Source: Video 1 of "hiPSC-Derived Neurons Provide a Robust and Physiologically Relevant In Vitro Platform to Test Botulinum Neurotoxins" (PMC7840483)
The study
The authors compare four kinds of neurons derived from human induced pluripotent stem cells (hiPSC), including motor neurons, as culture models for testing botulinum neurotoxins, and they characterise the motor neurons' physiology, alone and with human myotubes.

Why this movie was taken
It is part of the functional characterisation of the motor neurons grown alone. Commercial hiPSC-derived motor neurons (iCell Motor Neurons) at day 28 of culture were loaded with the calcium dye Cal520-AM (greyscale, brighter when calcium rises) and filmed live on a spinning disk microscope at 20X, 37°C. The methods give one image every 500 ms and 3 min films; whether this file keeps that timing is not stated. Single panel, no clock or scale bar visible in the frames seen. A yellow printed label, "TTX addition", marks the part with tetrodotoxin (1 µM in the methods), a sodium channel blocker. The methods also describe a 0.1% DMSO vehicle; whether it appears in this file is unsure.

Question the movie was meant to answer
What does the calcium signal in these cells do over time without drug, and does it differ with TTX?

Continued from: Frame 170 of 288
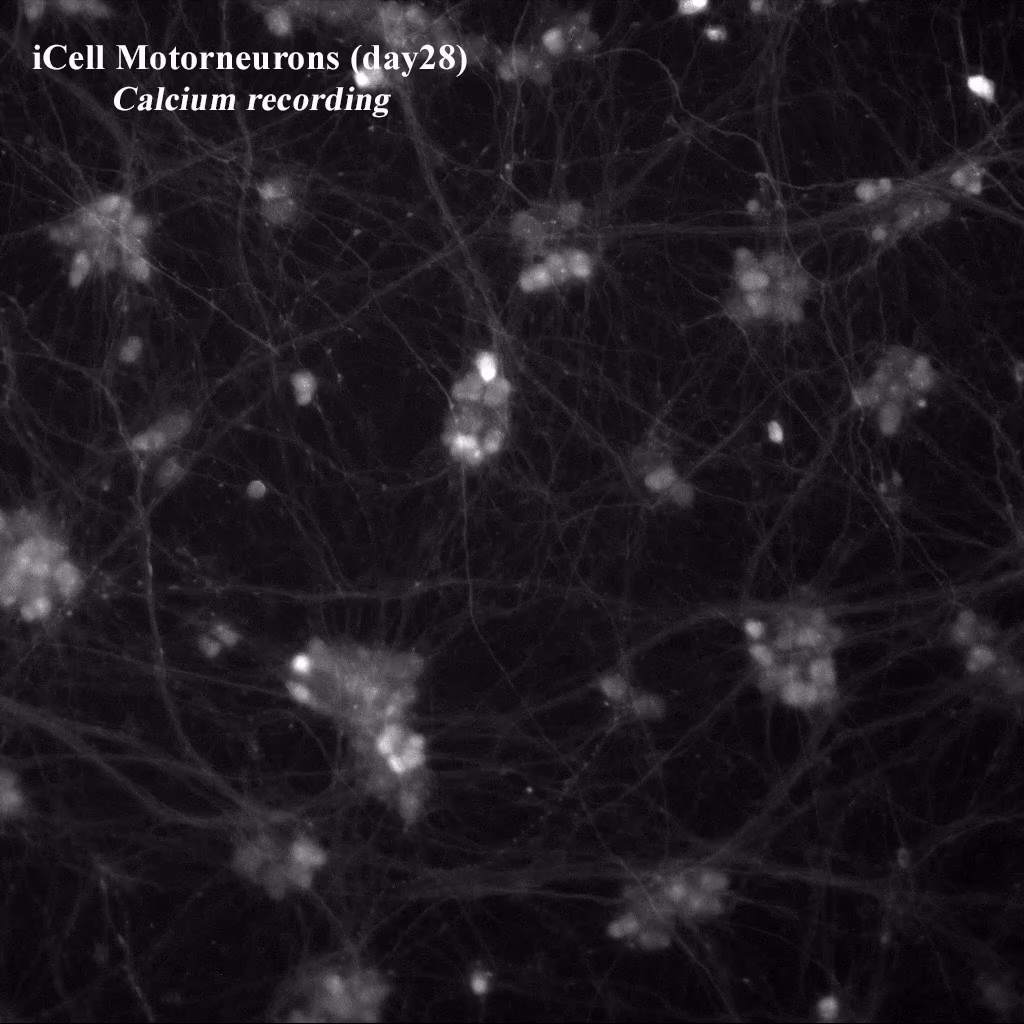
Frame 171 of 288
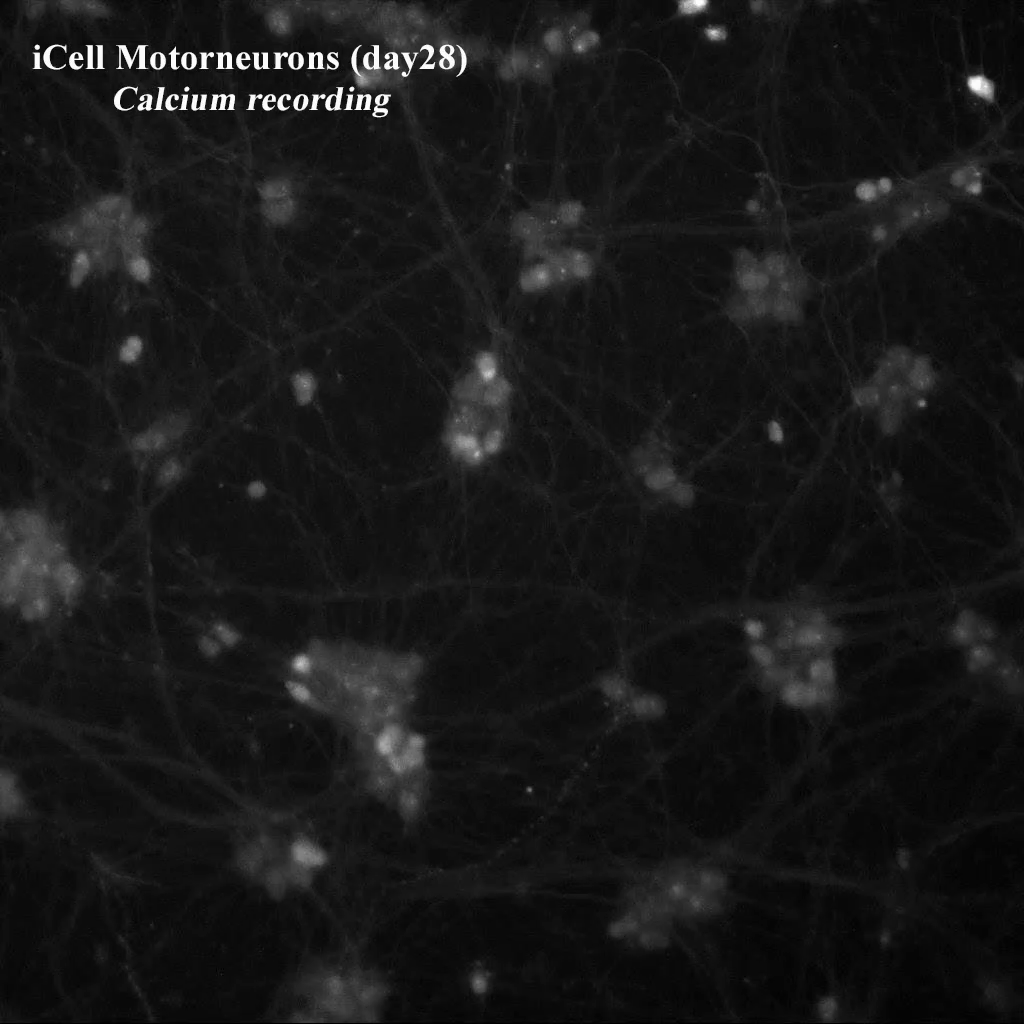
The motor neurons keep clearing calcium from the third burst, and thin processes again lead: axon bundles and the single axon leaving the central cluster lose much of their signal, while somata retain more. The central cluster's tip, nearly saturated one frame ago, drops sharply, so much of its brightness was burst calcium. The large cluster's edge and lower-lobe somata fall more gradually, as after earlier bursts, consistent with a larger load or slower extrusion.

Against this decline, the isolated pair below the upper cluster reaches its peak in both lobes, two frames after the network peak, and one soma near the upper margin also rises. Since the pair has now followed all three bursts by one to two frames, my frame 142 view that it can fire alone is only half of its behaviour: bursts probably also trigger or reset it. Delayed synaptic excitation or rebound from inhibition could do this; calcium imaging cannot tell them apart. The isolated round cell is already falling. The long beaded axon and the bright soma below the large cluster are back near their pre-burst levels.

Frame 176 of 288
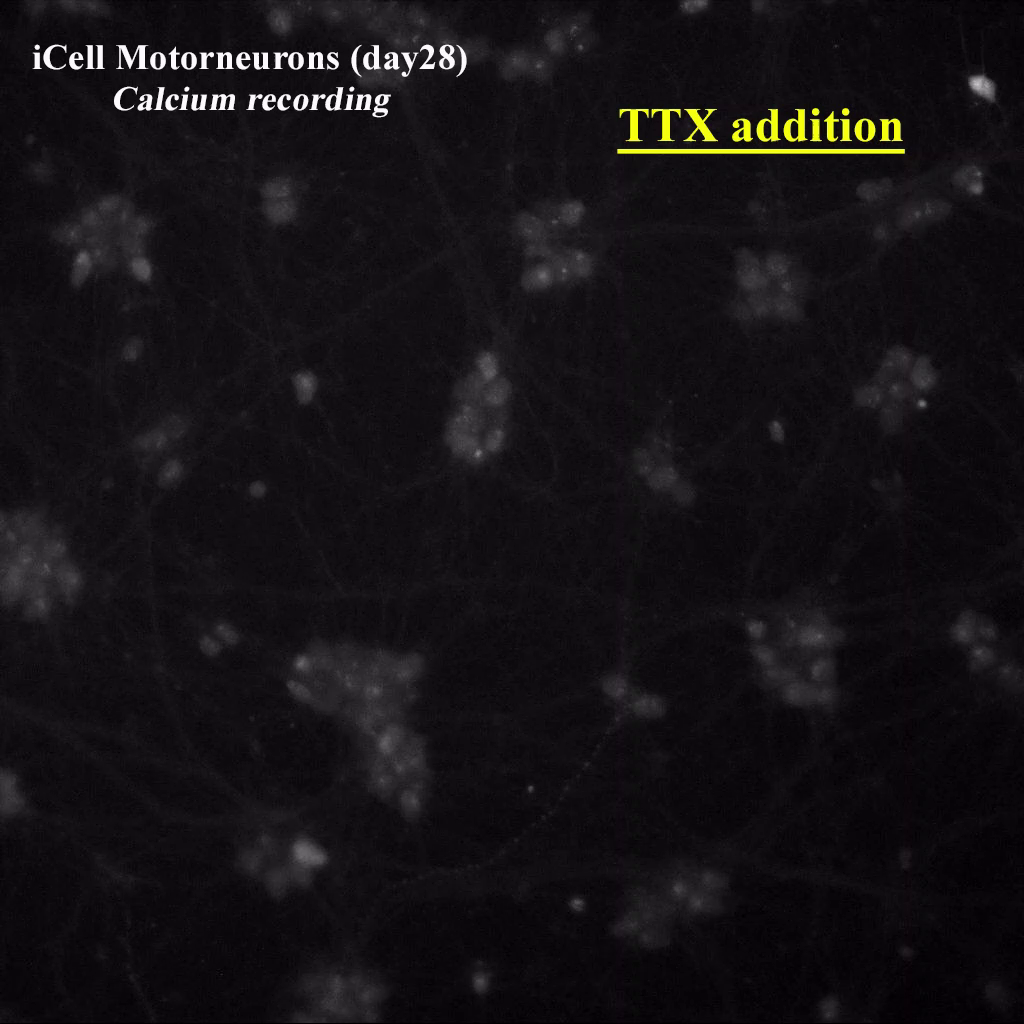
The motor neurons finish clearing the third burst's calcium before tetrodotoxin is marked. The large cluster's edge somata and the central cluster's tip step down toward rest, and the isolated pair stays bright for about two frames before falling clearly by 174. Because all this precedes the label, it is ordinary recovery rather than a drug effect.

With the label, at frame 176, the culture dims in one step, by about a sixth in a typical soma, including somata already near rest; the field shifts slightly, a compact cell at the upper edge is lost from view and drifting specks appear. This suggests a gap in recording while drug was added, with bleaching, focus or fluid disturbance, more than a sudden fall in resting calcium.

Tetrodotoxin should now plug sodium channel pores and prevent spikes, leaving calcium channels intact but without their usual trigger. Two kinds of silence can test this. Missing network bursts become informative only beyond the earlier 64 to 67 frames, near frame 236 if timing is continuous. The scattered single-cell transients, seen every few frames until now, should show an effect much sooner.

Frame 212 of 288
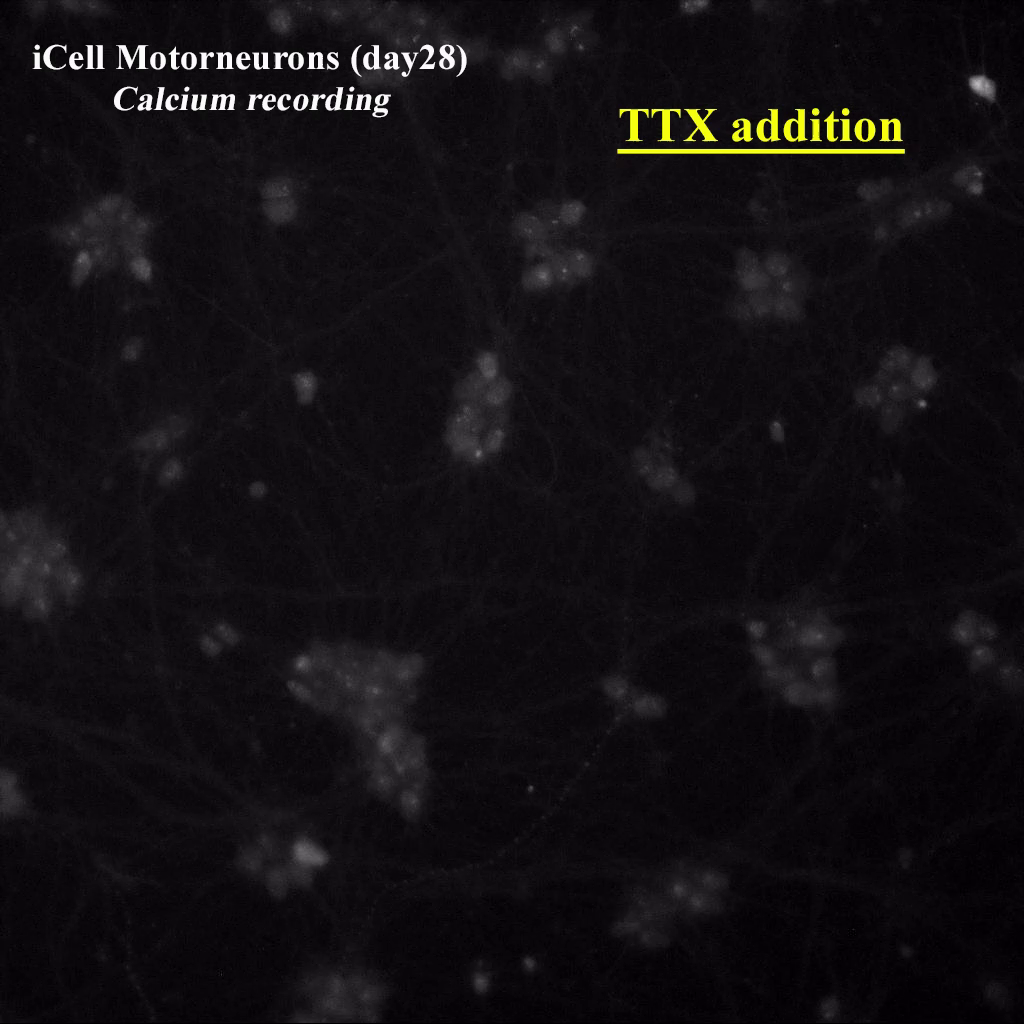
The motor neurons are almost silent with tetrodotoxin marked as present: clusters and axon bundles hold a low signal that fades only slowly over 36 frames. If sodium channels are blocked, no spikes should reach the voltage-gated calcium channels, while pumps hold resting calcium. Only 43 frames have passed since the third burst, fewer than the usual 64 to 67, so the missing burst alone would prove little. More telling is the loss of scattered firing. Before the drug, single somata and neurites flashed at many places between bursts; now the isolated pair, the round cell and the compact cell that blipped often between the upper clusters all stay dim.

One small cell body beneath an upper cluster brightens modestly at frames 186 and 187, so calcium may still rise locally in some cell without sodium spikes.

The bright soma below the large cluster and the varicosities of the long beaded axon remain visible and nearly steady, so resting calcium or dye load explains them better than firing. The new speck drifts steadily past stationary cells, so it is probably floating material stirred up by drug addition.

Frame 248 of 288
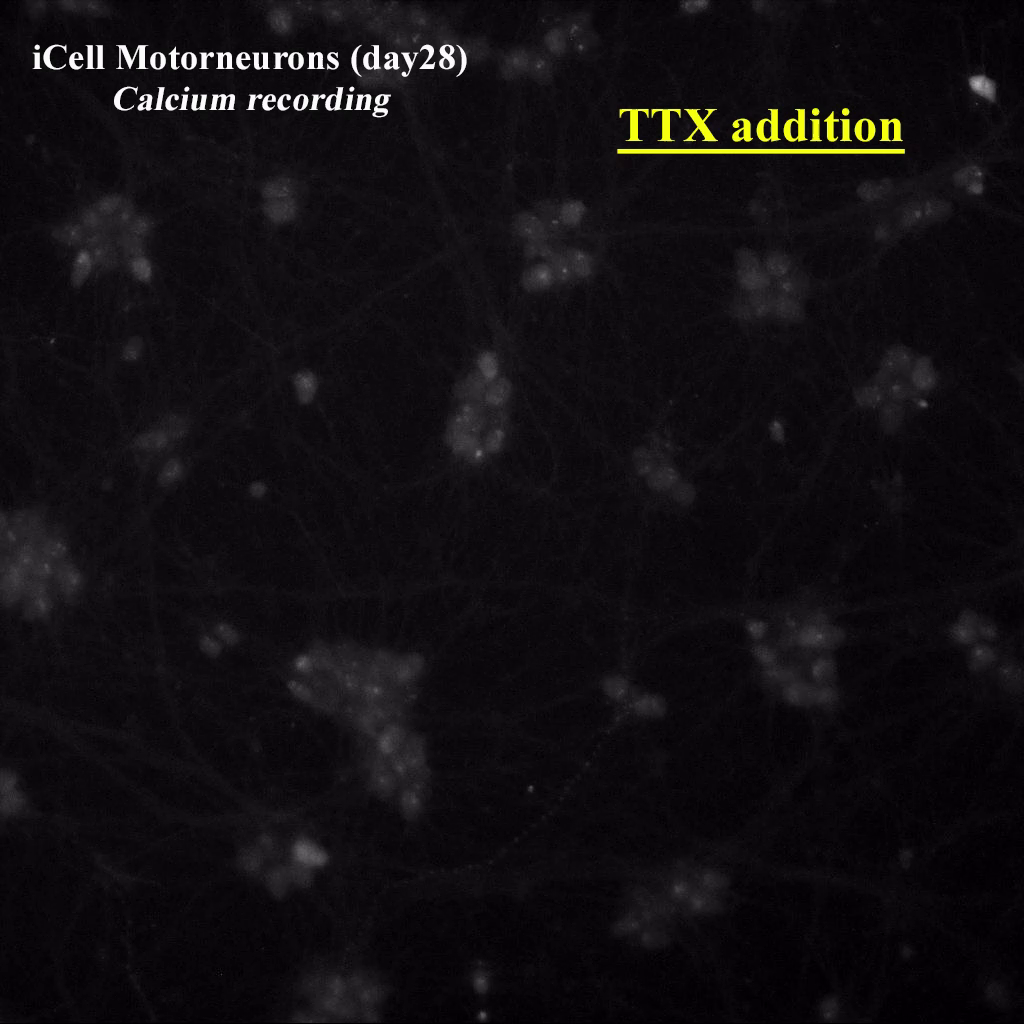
The motor neurons have now missed a burst. Clusters and axon bundles hold their resting calcium through frame 248, which is 79 frames after the third burst and 72 after the tetrodotoxin label appeared, beyond the earlier 64 to 67. Even if the recording gap hid where the network was in its cycle, that rhythm should have produced a burst by now. The likeliest reading is that blocked sodium channels prevent spikes, so the clusters cannot recruit one another and calcium channels lack their trigger. Fluid disturbance or a changed frame interval remain alternatives, since no vehicle control is shown.

The block does not remove every calcium event. At frames 228 to 231 one small soma more than doubles its signal, stays in place and returns nearly to rest, and the small body that brightened at 186 doubles for a frame at 226. Both had joined the earlier network bursts, so they are live neurons. Neither recruits a neighbour. Release from internal stores, or calcium channels opening without sodium spikes, could produce such isolated events.

The isolated pair stays dim, and the somata fade only slowly, so the silence is not simply loss of dye.

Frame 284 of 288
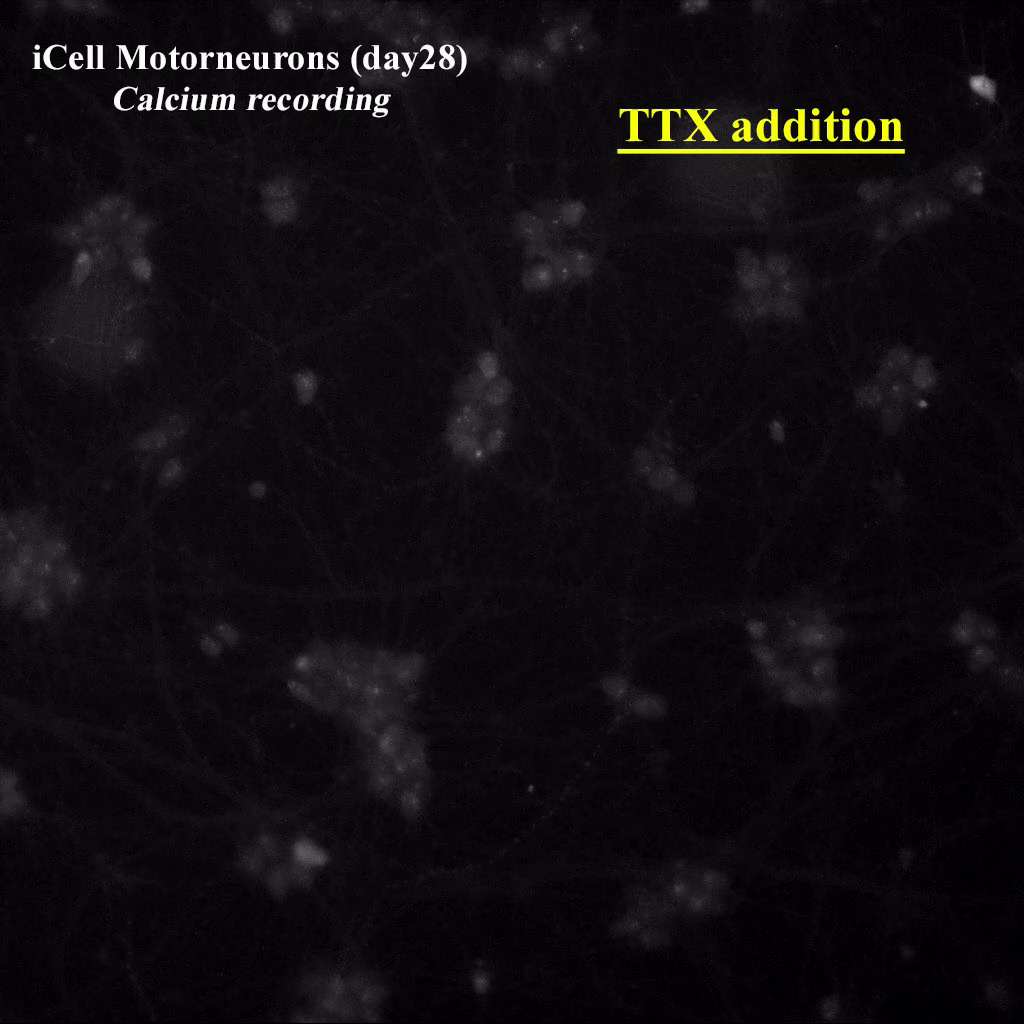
The motor neurons still produce no burst under tetrodotoxin, now 115 frames after the third one, against intervals of 64 to 67 before the drug. Somata in every cluster and the isolated pair hold near-resting calcium, the bundles show no transient, and the two small cells that flashed earlier in the drug give nothing comparable. A single unusually late burst is now a poor explanation, and the quiet better fits sodium channel block: without spikes, axons cannot recruit other clusters or trigger calcium entry. This supports sodium spikes as the carrier of the bursts, although fluid disturbance or altered frame timing cannot be excluded without a vehicle control.

Two diffuse glows enter from the edge of the field from about frame 274 and sweep past the upper clusters, moving several soma diameters per frame in nearly straight lines. They cross cell boundaries and open ground while the underlying somata brighten only as they pass, so they are out-of-focus floating material, not calcium waves.

The long beaded axon is slightly fainter, probably through bleaching. The somata keep a resting signal, so resting calcium regulation appears to persist without network firing.

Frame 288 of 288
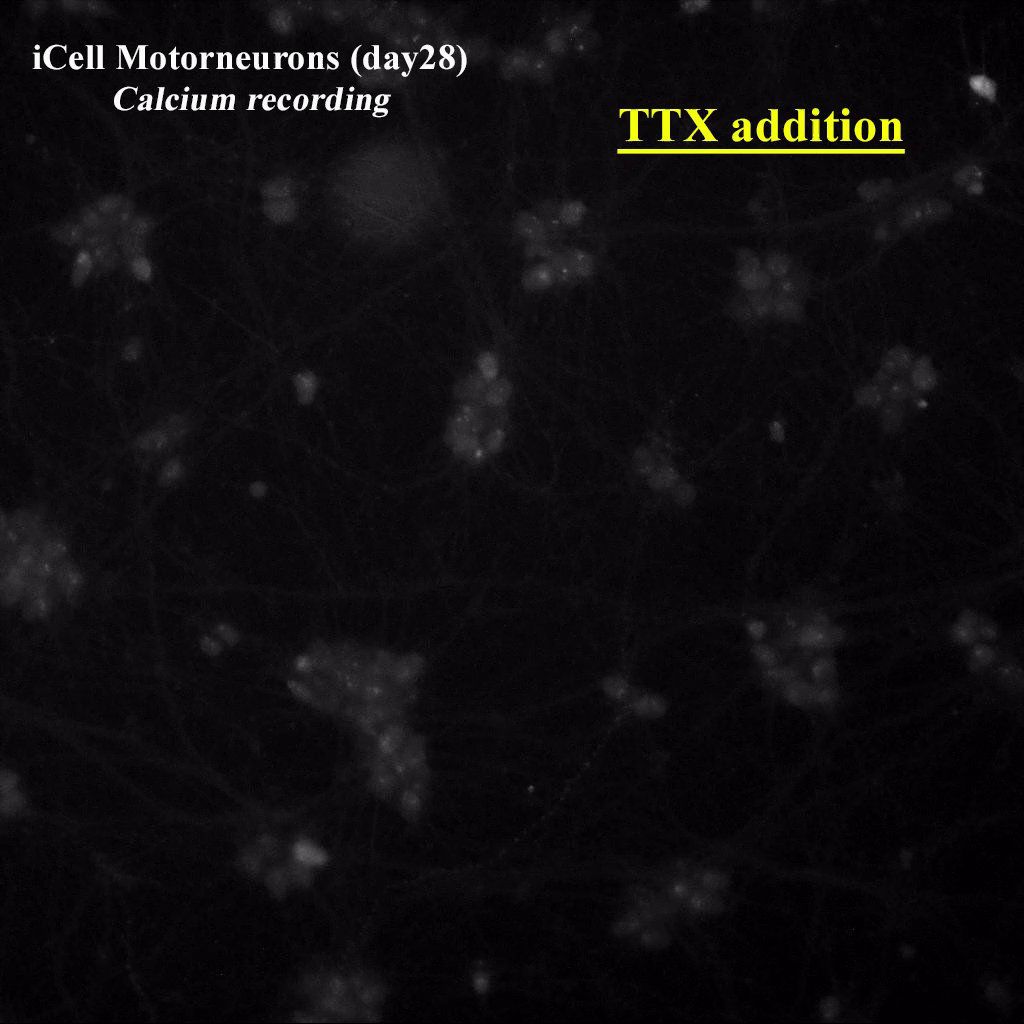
The motor neurons show no burst to the end of the recording: clusters, axon bundles and the isolated pair show no calcium transient of their own, now 119 frames after the third burst. Sodium channel block remains the likeliest cause, although at the earlier spacing only one burst has clearly been missed, and washout of tetrodotoxin, which would test recovery, is not shown. Scattered firing adds more weight. Before the drug, single cells and neurites flashed at some thirty places during the quiet phases; under it, only two small cells did. The isolated pair had never paused for more than about 64 frames, so its activity probably needs sodium spikes too, while the two exceptions suggest that a minority of cells can still raise calcium without them.

The diffuse glow drifts steadily past an upper cluster, whose somata look brighter only while it overlaps them. That supports floating, out-of-focus material rather than a calcium wave.

The somata keep a resting signal that has faded by about a fifth since the label, as bleaching would produce, and they keep their shape, so the cells appear intact: the drug condition removes synchronised calcium events and most single-cell ones.

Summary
These motor neurons have gathered into clusters of cell bodies joined by axon bundles, and before the drug they work as a coupled network with a burst-and-pause rhythm. Calcium rises in nearly all clusters and connecting neurites within one frame at frames 38, 102 and 169. The likely mechanism is recurrent excitation: sodium spikes recruit other clusters and open voltage-gated calcium channels. In rodent spinal cultures, blocking fast glutamatergic transmission abolishes such bursts and leaves irregular intrinsic spiking (PMC7198714). Most of each rise is gone by the next frame, probably through synaptic depression and after-hyperpolarisation. Neurites clear calcium first, while some somata take several frames. Between bursts the clusters rest, but single cells and axons keep firing: an isolated pair, a round cell, a compact cell and a group of scattered somata that light together (35, 42, 119, 156). The intervals, 64 and 67 frames, would be about 32–34 s at 500 ms per frame. The tetrodotoxin label appears at frame 176. From then to frame 288 no burst occurs and nearly all single-cell activity stops; two small cells still flash (186–187 and 226; 228–231).

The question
Without drug, calcium shows recurrent synchronised bursts (frames 38, 102, 169) and scattered single-cell transients between them. With tetrodotoxin, no burst is seen from frame 176 to 288, reaching 119 frames after the last one, and the places with local transients fall from about thirty in 130 quiet frames to two in 88. The movie therefore shows a clear difference, and sodium-spike dependence of the bursts and of most single-cell firing is its likeliest explanation. The causal answer is still partial: only one expected burst is clearly missed, there is no identified vehicle segment or washout, timing may be discontinuous at drug addition, and focus or fluid disturbance cannot be excluded. The two remaining active cells show that not every calcium event is abolished. The stepwise dimming at the label, about a sixth in a typical soma, is not evidence of lowered resting calcium.

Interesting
1. An isolated pair of touching cells peaks one to two frames after all three bursts (40, 104, 171) but also fires between them (18, 123). Bursts may trigger delayed excitation or rebound in cells with intrinsic activity. Confidence is high for the pattern and low for the mechanism. Patch recording with glutamate, GABA and glycine receptor blockers would separate these.

2. Two small cells that join the bursts still show transients under tetrodotoxin. Store release, or calcium channels opening without sodium spikes, could explain them. I am confident of the events, not of the cause. Store depletion and calcium channel blockers added to tetrodotoxin would test it.

3. In one smooth neurite below the large cluster, calcium advances about three soma diameters in nine frames (81–90), far too slowly for a spike. A store-release wave or slow filling from its parent cell is possible. I am confident of the slow front and unsure of the cause. Faster imaging with ryanodine or IP3 receptor block would help.

4. The same somata, at the large cluster's edge and lower lobe and the central cluster's tip, clear calcium slowly after each burst (44, 106, 171). They may carry larger loads, extrude slowly or be a different subtype. I am fairly confident of the repeat. Evoked spike trains with ratiometric imaging would test this.

